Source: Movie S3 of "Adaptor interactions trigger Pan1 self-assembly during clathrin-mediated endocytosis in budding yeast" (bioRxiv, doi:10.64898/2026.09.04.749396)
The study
The authors work on clathrin-mediated endocytosis in budding yeast (Saccharomyces cerevisiae). They ask how Pan1, an essential scaffold protein of the late endocytic coat, assembles and what role its binding partners have. Pan1 has two EH domains that bind NPF motifs in the adaptor proteins Ent1, Ent2, Yap1801 and Yap1802.

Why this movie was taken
It belongs to the experiments in which NPF motifs in the adaptors were changed to NAA to disrupt EH-NPF binding while keeping the rest of each adaptor. The strain here is 14NPF-NAA, with all fourteen motifs across the four adaptors mutated. Pan1 is at its endogenous level, not overexpressed. Green is fluorescently tagged Pan1, probably Pan1-mNeonGreen as in the related figure, though the movie legend does not name the tag. It is a single-panel live-cell movie of 100 frames, probably widefield. Cells were grown at 24 °C and held on concanavalin A-coated coverslips. No clock is printed and the frame interval is not stated. Scale bar 5 µm. No wild-type cell is shown for comparison.

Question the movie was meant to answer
Where in the cell is Pan1 found, and how does its signal behave over time, when the adaptors' NPF motifs are mutated?

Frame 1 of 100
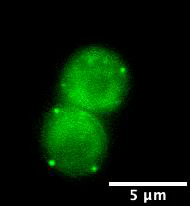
Two abutting yeast cells, possibly a mother and daughter near separation, are still concentrating Pan1 at a few endocytic sites on the plasma membrane although all fourteen adaptor NPF motifs are mutated. In normal yeast, clathrin and early adaptors mark a site; Pan1 then arrives with End3 and Sla1 in the late coat, linking the membrane-bound adaptors to the actin machinery. Arp2/3-nucleated actin pulls the membrane inward against turgor, and after scission the coat disassembles and Pan1 returns to the cytosol. Pan1's EH domains bind NPF motifs in Ent1/2 and Yap1801/2, so this strain asks whether that contact is what brings Pan1 to the membrane and confines it there.

One cell has three bright Pan1 spots at its edge; the other has one bright spot and a few fainter ones, some probably on membrane slightly out of focus. Pan1 can therefore assemble locally without these motifs, perhaps through End3, Sla1 or other coat contacts. Much signal also fills the cytoplasm, dimmer over a rounded area that is probably the vacuole. This suggests a large unassembled pool, though autofluorescence and out-of-focus light contribute and there is no wild-type cell for comparison. Whether the spots are dynamic endocytic sites or stable clusters requires later frames.

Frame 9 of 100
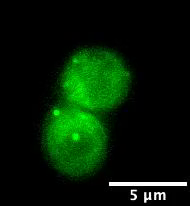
Pan1 is turning over at the plasma membrane, so most of these assemblies are not fixed clusters. In the lower cell, the two sites far from the neighbour fade one after the other, the brighter one shifting about 0.15 µm inward as it dims. The site near the junction persists and brightens. The upper cell loses its right-hand site by frame 3, while its left-hand site gains Pan1 until about frame 6 and then edges about 0.2 µm inward. A faint new one appears at its upper-left edge from frame 7. Coat disassembly after productive endocytosis would look like this, but Pan1 alone cannot show that a vesicle formed.

A different assembly appears well inside the lower cell at frame 4. It starts diffuse, becomes compact and zigzags to a point roughly 0.5 µm nearer the vacuole area, taking steps of 0.1-0.4 µm that no edge site makes. It is probably a cytoplasmic Pan1 cluster, perhaps held together by Pan1's multivalent contacts with itself or partners such as End3 and Sla1 without adaptor anchoring. A site on the upper or lower membrane, or a cluster drifting into focus, remains possible.

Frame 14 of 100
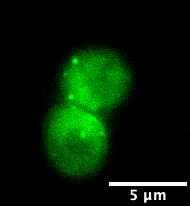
Pan1 goes through assembly and disassembly at the plasma membrane, now visible as separate phases. In the lower cell, the persistent site near the junction moves about 0.2 µm inward as it dims, then is gone by frame 13. This resembles the actin-driven inward movement and uncoating of a normal late coat, though Pan1 alone cannot prove scission. The upper cell is building sites: the faint one noted earlier brightens steadily while staying in place, and a second emerges near the junction and strengthens. Local Pan1 recruitment and release therefore continue without the adaptor NPF motifs, though perhaps less efficiently.

The compact interior assembly in the lower cell behaves differently, vanishing between two consecutive frames without inward-tracking or gradual fading. It more likely left the focal plane than dissolved, which favours a mobile cytoplasmic cluster. At the end, a dimmer interior spot appears roughly 0.5 µm away; it may be the same cluster returning or a new one.

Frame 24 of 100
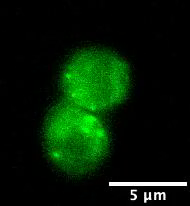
Pan1 now runs through nearly complete assembly cycles at the plasma membrane. In the upper cell, a faint site on the left edge brightens in place over about four frames, holds, then dims and shifts about 0.2 µm inward. The older site above it and the one near the junction show the same dimming with an inward step of about 0.2 µm. This order, recruitment in place and then quick movement and loss, strengthens the case that actin still pulls on coats that lack adaptor NPF contacts. In the lower cell, a junction site strengthens and then disappears, while a site on the lower-left edge flickers twice before strengthening.

The lower cell's interior Pan1 behaves differently: its spot brightens and moves up to 0.3 µm between frames without a consistent direction, beside a broader bright patch that persists near the junction. The moving spot is probably a cytoplasmic cluster, perhaps sustained by multivalent Pan1 contacts. The patch, and a compact spot beyond it at the right-hand edge, hardly move, so they could equally be sites on tilted or out-of-focus membrane.

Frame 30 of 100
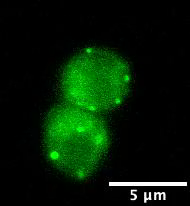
The upper cell is starting a new round of Pan1 recruitment at its plasma membrane. Its left-hand sites disappear within the first two frames. Three new ones then emerge almost together at the top, right and lower-right edges, and strengthen in place while the junction site persists. The lower cell adds one at its far pole. New membrane sites therefore still form without adaptor NPF motifs, so these contacts are not strictly required for Pan1 to reach the membrane; other late-coat contacts probably suffice.

The lower cell's left-hand spot follows a different course. It nearly doubles in a single frame where a weak site had been flickering, becomes the brightest assembly in either cell, and stays bright while wandering back and forth by up to about 0.35 µm in a frame, more than any edge coat moves. Gradual coat growth fits this poorly; I now suspect a cytoplasmic Pan1 cluster that entered focus or joined Pan1 near the cortex, though a stalled coat remains possible. Meanwhile the broad junction patch disperses, and the interior spot beside it blurs and sharpens again, consistent with a mobile cluster moving through focus.

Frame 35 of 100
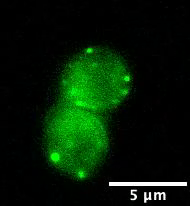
The upper cell keeps Pan1 sites at different stages side by side, as expected if each coat runs its own assembly programme. Its top and right-hand sites strengthen in place, and a new one appears beside the lower-right site and slowly gains Pan1. The lower-right site itself holds steady, then shifts about 0.1-0.2 µm inward and nearly vanishes, consistent with actin-driven internalisation and uncoating. At the junction one site dims while its neighbour strengthens. The lower cell's far-pole site is also still recruiting Pan1.

The lower cell's interior assembly travels about 0.8 µm in one frame, then 0.3 µm, along the apparent vacuole border. It disappears and returns only faintly, which fits a cytoplasmic cluster moving through focus. The upper cell shows a similar interior spot, but only briefly at frame 32. The broad patch near the lower cell's right-hand edge condenses and fades, so it could be a cluster or a tilted membrane site. The brightest left-hand assembly still wanders about 0.2 µm and back with no detectable loss of Pan1, although its signal is saturated; outlasting the turnover nearby favours a cluster or a stalled coat.

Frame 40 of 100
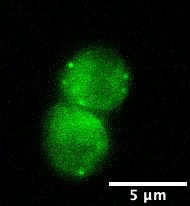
Several Pan1 coats reach the end of their cycle together. The upper cell's top and right-hand sites hold bright, shift about 0.1 µm inward, then lose most of their Pan1 within one or two frames. The lower-right neighbour peaks and drops just as fast, while a new site on the upper-left membrane gains Pan1 in place. The lower cell's far-pole site also dims and edges inward. Slow recruitment followed by abrupt release fits actin-driven internalisation and uncoating, which in wild-type yeast involves the Ark1/Prk1 kinases phosphorylating Pan1.

The lower cell's brightest left-hand assembly shrinks over about three frames and is gone, with no clear inward track. I called it a cluster or stalled coat that did not lose Pan1; it was long-lived rather than permanent, and may have disassembled or left focus. The interior assembly sharpens again, travels about 0.5 µm over two frames, away from that site, then vanishes abruptly, still suggesting a mobile cytoplasmic cluster crossing the focal plane.

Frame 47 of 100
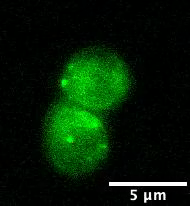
The upper cell runs two neighbouring Pan1 coats out of step, so each site seems to follow its own clock. The upper-left coat stays bright and in place until frame 45, steps about 0.1 µm inward at frame 46, and has lost nearly all its Pan1 by frame 47. The site below it climbs from barely detectable to the brightest in this cell without leaving the membrane. The right-hand and junction sites are gone within the first two frames, as is the lower cell's far-pole site. A new site appears on the lower cell's right edge at frame 46.

Inside the lower cell, no Pan1 spot is visible at frame 40; one returns faintly at 41, blurs at 43, then is compact by 44 about 0.5 µm from its position at 42 and nearly stationary. This supports a cluster passing through focus, though I cannot prove it is the one seen before. Pan1 signal also concentrates at the shoulder near the junction, either in another cluster or at sites on tilted membrane; cytoplasm squeezed beside the vacuole probably adds to the broader glow.

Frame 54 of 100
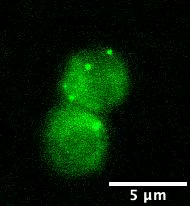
The upper cell now has an interior Pan1 assembly that can be followed over many frames, so such assemblies are not peculiar to the lower cell. It starts faint at frame 48, is sharp at 50, blurs at 51 and is sharp again from 52, moving 0.1-0.4 µm between frames without a steady direction. That fits a cytoplasmic cluster held together by contacts other than adaptor NPF motifs, although Pan1 on the upper or lower membrane is not excluded.

Membrane coats keep cycling. The upper cell's bright left site stretches along the membrane at 50-51, then only a smaller spot about 0.2 µm farther along remains and fades by 54. Two adjacent coats ending at different times would explain this better than an inward-moving invagination. The site beside the junction gains Pan1 in place, and another at the top is already bright at frame 51. The lower cell's right-edge site peaks near frame 49, edges about 0.1 µm inward and is gone by 53.

The lower cell's interior spot steps about 0.4 µm, wanders, is last seen faintly at frame 52, then vanishes. The shoulder assembly instead persists and becomes more compact, favouring a membrane site or cortex-associated cluster over a freely moving one.

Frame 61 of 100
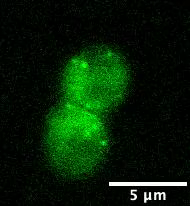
The lower cell gathers Pan1 into an unusually large assembly at the shoulder, then loses it while an interior assembly approaches. The shoulder assembly broadens through frame 57, larger than the single coats nearby, and shrinks from 58-59. A faint interior spot appears about 1.5 µm away at 58 and steps toward it, to about 1.0 µm at 59 and 0.7 µm at 60, when their signals join into one streak; by 61 two dim patches lie about 0.6 µm apart, one of them probably this spot. An inbound cluster is therefore likelier than material pulled off the shoulder. The loss weakens my reading of one membrane site; several crowded Pan1 assemblies, or a cluster spreading or leaving focus, fit better.

The membrane programme continues. The upper cell's top coat holds until 57, then moves about 0.15 µm inward and dims by 61, as actin-driven internalisation would predict. Its junction-side coat is gone by 58-59, and the lower cell starts a right-edge site around 59-60.

The upper cell's interior assembly dims almost in place at 56-57, is bright again by 58 and jumps about 0.4 µm by 61, like a mobile cytoplasmic cluster dipping out of focus.

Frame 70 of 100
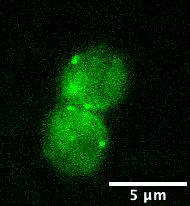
Pan1 is mostly in the recruitment phase at the plasma membrane, with four coats building or holding while few finish. The upper cell's left site grows from barely detectable to its brightest coat without leaving the edge. By frames 69-70 it is stretched along the membrane, which suggests a second coat starting beside it rather than an inward-moving invagination. The lower cell's right-edge coat gains Pan1 by 63 and holds bright through 70, with at most a 0.1 µm inward shift, so it has not yet uncoated. At the junction, the left site strengthens, then dims with a small step into the lower cell, while its neighbour in the upper cell condenses from a diffuse signal into a compact spot.

Both cells lose their interior spots by 63. The lower cell then shows a diffuse patch at 65, a compact spot about 0.4 µm away at 67, nothing clear at 69 and a faint spot at 70, again like a mobile cluster crossing focus. A broad concentration in the upper cell's left cytoplasm intensifies, perhaps an out-of-focus cluster or cytoplasm beside the vacuole.

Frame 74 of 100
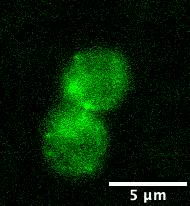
Pan1 coats that had been building are now coming apart, while the lower cell starts replacements. Its right-edge coat stays bright through frame 71, dims at 72 with perhaps 0.1 µm of inward shift, and is gone by 73; the left junction coat is lost by 72. This abrupt release after a long hold again fits internalisation and uncoating, though Pan1 alone cannot show scission. The upper cell's stretched left site resolves into two spots at 71, then only the upper one remains, dimming in place. That supports two neighbouring coats on separate clocks. The other junction coat persists, and faint Pan1 sites emerge on the lower cell's left edge and far pole.

The lower cell's interior assembly stays faint and moves about 0.2 µm at most through 72, jumps about 0.5 µm as it sharpens at 73, and by 74 leaves only a broad glow, probably by going out of focus. The upper cell's left concentration, about 1 µm wide, alternately tightens and blurs without moving away, so it could be a cluster just out of focus or coats on tilted membrane.

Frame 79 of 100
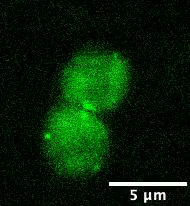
Pan1 is being recruited and released at separate membrane sites, while the upper cell's interior concentration loses definition. The lower cell's left-edge coat gains Pan1 steadily and stays in place, becoming a compact spot, whereas the weaker site below it fades. Its far-pole coat is lost by frame 78, and a faint new one appears about 0.5 µm along the membrane. The upper cell's upper-left coat, which had been dimming, regains Pan1 from 75, peaks at 76-77 and is almost gone at 78, with perhaps 0.1 µm of inward shift. Either its decline was only a pause or a second coat formed at the same place.

At the junction, the upper cell's long-lived coat peaks at 78 as a small neighbour emerges. By 79 their signals form a band along the membrane, suggesting adjacent coats rather than an invagination. Pan1 also concentrates intermittently just across the junction.

The upper cell's left concentration breaks up from 75 into diffuse signal without a trackable spot leaving. Dissolution or loss of focus could explain this, and it argues against one stable cluster.

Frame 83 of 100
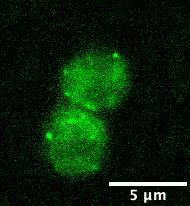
Pan1 is being loaded onto a new endocytic coat in the upper cell while its junction coats slowly lose theirs. The upper-right site, faint at frame 79, gains Pan1 in place to a bright, compact spot by 82, and a fainter one condenses on the lower-left edge by 83. The lower cell's left-edge coat has kept its Pan1 for the whole interval, with at most 0.1 µm of inward shift, so it has not uncoated.

At the junction, the band stays bright through 81, then dims over two frames while remaining stretched along the membrane. That decline is more gradual than the abrupt release at single sites, as expected if neighbouring coats disassemble at different times, though focus could contribute.

Just across the junction, the lower cell's assembly tightens at 80 and then disperses. A separate patch appears about 1.3 µm away at 82, and by 83 an uneven streak runs back toward the junction, probably clusters in cytoplasm beside the vacuole; I cannot tell whether the same Pan1 moved there.

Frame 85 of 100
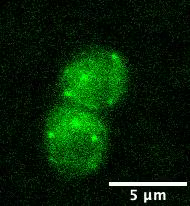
Two membrane coats that had finished loading Pan1 now appear to be entering internalisation. The lower cell's left-edge coat, which had held bright and in place, steps about 0.1 µm inward at frame 84 while still bright, then dims at 85. The upper cell's upper-right coat dims at 85 with a similarly small shift. Movement before loss at the left-edge site is the order expected if actin pulls the coat in before it disassembles, although neither coat is fully gone. The junction band shrinks to its right-hand end at 84 and is almost gone at 85, so its release finishes unevenly along the membrane. The upper cell's lower-left coat meanwhile gains Pan1, and a lower-right site condenses.

Pan1 also concentrates away from the cell edges. The lower cell's streak separates into two patches at 84, then becomes one broad patch, while a spot roughly 0.8 µm from its right edge sharpens nearly in place. The upper cell gains an interior spot at 85. Clusters coalescing or entering focus could explain these, as could coats on out-of-focus membrane.

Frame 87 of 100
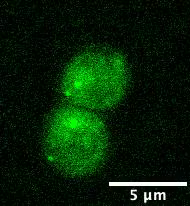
The lower cell finishes one Pan1 coat and loads another farther along the same membrane. Its left-edge coat, which stepped inward at frame 84, is gone by 86, completing the order of long hold, movement and rapid loss expected of actin-driven internalisation and uncoating, though scission is unproven. A small site about 1.5 µm away on that edge brightens in place through 87. In the upper cell, the upper-right coat fades to a diffuse remnant and the lower-left coat shrinks without moving inward. The lower-right site is gone by 86, so the condensation I noted at 85 did not develop into a lasting coat.

Interior Pan1 diverges. The lower cell's junction-side patch tightens into its brightest assembly, shifting about 0.25 µm, while the sharp spot near its right side vanishes in one frame, probably by leaving focus. The upper cell's spot shifts about 0.3 µm, then 0.4 µm toward the lower-left edge while becoming compact. That favours a mobile cytoplasmic cluster, if it is the same object.

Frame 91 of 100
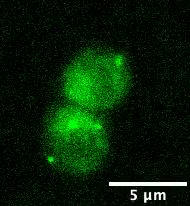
The two cells again show Pan1 loading and release running independently at separate membrane sites. The lower cell's left-edge coat gains Pan1 through frame 91 without leaving its place, as expected of a late coat still recruiting before actin pulls on it. The upper cell's lower-left coat, which had shrunk, instead regains Pan1 at 88-89, moves about 0.2 µm inward as it dims from 90, and is weak at 91. At the upper right, the diffuse remnant sharpens into a bright spot by 90, about 0.4 µm from the old site and so perhaps a new coat.

Interior Pan1 is more erratic. The upper cell's spot moves about 0.3 µm toward the edge at 88 and the same distance back at 89, then blurs into broad signal at 90. In the lower cell, a patch sharpens at 89, vanishes, and a spot emerges about 0.8 µm away at the shoulder, faint at 90 and clear at 91; both could be mobile clusters crossing focus. The junction-side assembly broadens but stays put, so it is longer-lived or anchored, or lies on tilted membrane.

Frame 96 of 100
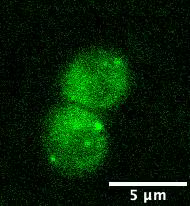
The lower cell is loading Pan1 onto its shoulder while its left-edge coat comes apart. The shoulder spot, already clear at frame 91, keeps gaining Pan1 in place and is the brightest assembly in either cell by 96. It therefore looks more like a membrane coat recruiting Pan1 than the mobile cluster I suggested at 91. The left-edge coat stays bright through 93, then dims while edging about 0.15 µm inward, and a weaker spot remains. The upper cell's upper-right coat holds through 94 and dims with perhaps 0.1 µm of inward shift. Both look like the start of actin-driven internalisation and uncoating, still incomplete.

Interior Pan1 remains abrupt. The upper cell shows a spot only at 92 and another at 95 that is almost gone at 96, and the lower cell gains one over its apparent vacuole from 94. Mobile clusters or out-of-focus membrane sites could explain these. The junction-side assembly blurs at 94, sharpens at 95 and blurs again without travelling, more like movement through focus than repeated dissolution.

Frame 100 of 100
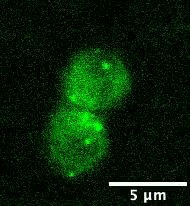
The cells end the movie still cycling Pan1 at the plasma membrane. The lower cell's left-edge remnant is gone by frame 98-99, while a faint coat appears at its far pole at 98 and then strengthens in place. The upper cell's upper-right coat fades out by 99, and a lower-left one strengthens. The shoulder coat stays bright and close to its place, so it has not internalised.

The upper cell's interior assembly shifts 0.3-0.6 µm between frames, reversing direction, as a mobile cluster would. The lower cell's spot over the apparent vacuole stays within about 0.15 µm while gaining Pan1, so a coat on out-of-focus membrane is the likelier reading. The junction-side signal, which had not been travelling, now condenses about 0.9 µm away, closer to the junction itself; it moved or a new assembly formed.

Overall, Pan1 reaches membrane sites and leaves them without adaptor NPF motifs, while probable cytoplasmic clusters suggest weaker confinement to the membrane. Testing that needs a wild-type comparison and a membrane or actin marker.

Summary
Pan1 normally joins the late endocytic coat, where it links adaptors on the plasma membrane to the actin machinery and is released at uncoating. In these two 14NPF-NAA cells it still cycles this way. At frame 1 Pan1 marks a few sites on the cell edges above a cytoplasmic haze. Individual sites then gain Pan1 in place, often step 0.1-0.2 µm inward, and lose it quickly (upper cell's top and right coats, frames 28-40; lower cell's left-edge coat, 74-86). Twenty edge sites that could be followed stay detectable for a median of 12 frames (7-17), and new ones appear throughout, including the far-pole coat at 98-100.

Pan1 also forms interior spots. These appear or vanish within a frame or two and move a median of about 0.25 µm per frame, up to 0.8 µm, mostly without steady direction; edge sites move about 0.05 µm and never more than 0.15 µm. They occur in the lower cell from frame 4 and in the upper cell briefly at 32 and clearly from 48. They are probably mobile cytoplasmic clusters crossing focus. A very bright left-side assembly (about 25-38) and the shoulder accumulation (about 44-61) were also eventually lost.

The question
The movie answers this partly. Pan1 is found at dynamic plasma-membrane sites, in diffuse cytoplasm and in interior assemblies that are probably cytoplasmic clusters. The membrane sites assemble and disassemble repeatedly, so the adaptor NPF motifs are not strictly required for Pan1 recruitment or release. The interior spots (4-9, 30-38, 41-61, 85-89, 95-100) suggest that EH-NPF binding helps confine Pan1 assembly to the membrane. A coat on the upper or lower membrane should be as still as the edge coats, so the mobile spots fit that poorly; stationary ones, such as the spot over the lower cell's vacuole at 94-100, could be such coats.

The link to Pan1's own EH domains is not proven, because the early scaffold Ede1 also binds adaptor NPF motifs through its EH domains. Ede1 with mutated EH domains forms cytoplasmic puncta (PMC11451990), and Ede1 condensates in cells lacking Yap1801, Yap1802 and AP-2 recruit Pan1 (PMC9064294). Without wild-type cells, a frame interval or an actin marker, the movie cannot show whether recruitment, lifetime or internalisation is altered; wild-type Pan1 patches last about 28 s (PMC5559269). Noise and background rise strongly while cell brightness hardly falls, so the frames were probably rescaled against bleaching. Brightness should not be compared between early and late frames, and faint late spots are less certain.

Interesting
1. Pan1 nearly doubles in one frame at the lower cell's left edge at frame 25, where a weak site had flickered, and the assembly then wanders for about 14 frames. A cytoplasmic cluster may have docked at the cortex, or a coat stalled. Confidence is low. Fast 3D imaging with Sla1, Abp1 and Ede1 markers would show whether it carries coat proteins, triggers actin or sits on an Ede1 condensate.

2. Pan1 accumulates repeatedly at the lower cell's shoulder near the junction (44-61, 90-100). At 58-61 an interior spot steps toward it from about 1.5 to 0.6 µm, as if clusters can meet cortical Pan1. This could be a polarised hot spot for endocytosis after division, or cytoplasm squeezed beside the vacuole. Recurrence is fairly certain, its cause is not. Septin, polarity and vacuole markers, with site maps from many cells, would separate these.

3. Neighbouring coats appear to keep separate clocks (upper cell's left edge, 40-54 and 69-78; junction band, 79-85). Local timing may depend on each coat's own cargo or kinase recruitment. Confidence is moderate, since close spots overlap. TIRF imaging of Pan1 with Ark1 or Prk1, comparing nearby with distant pairs, would test it.

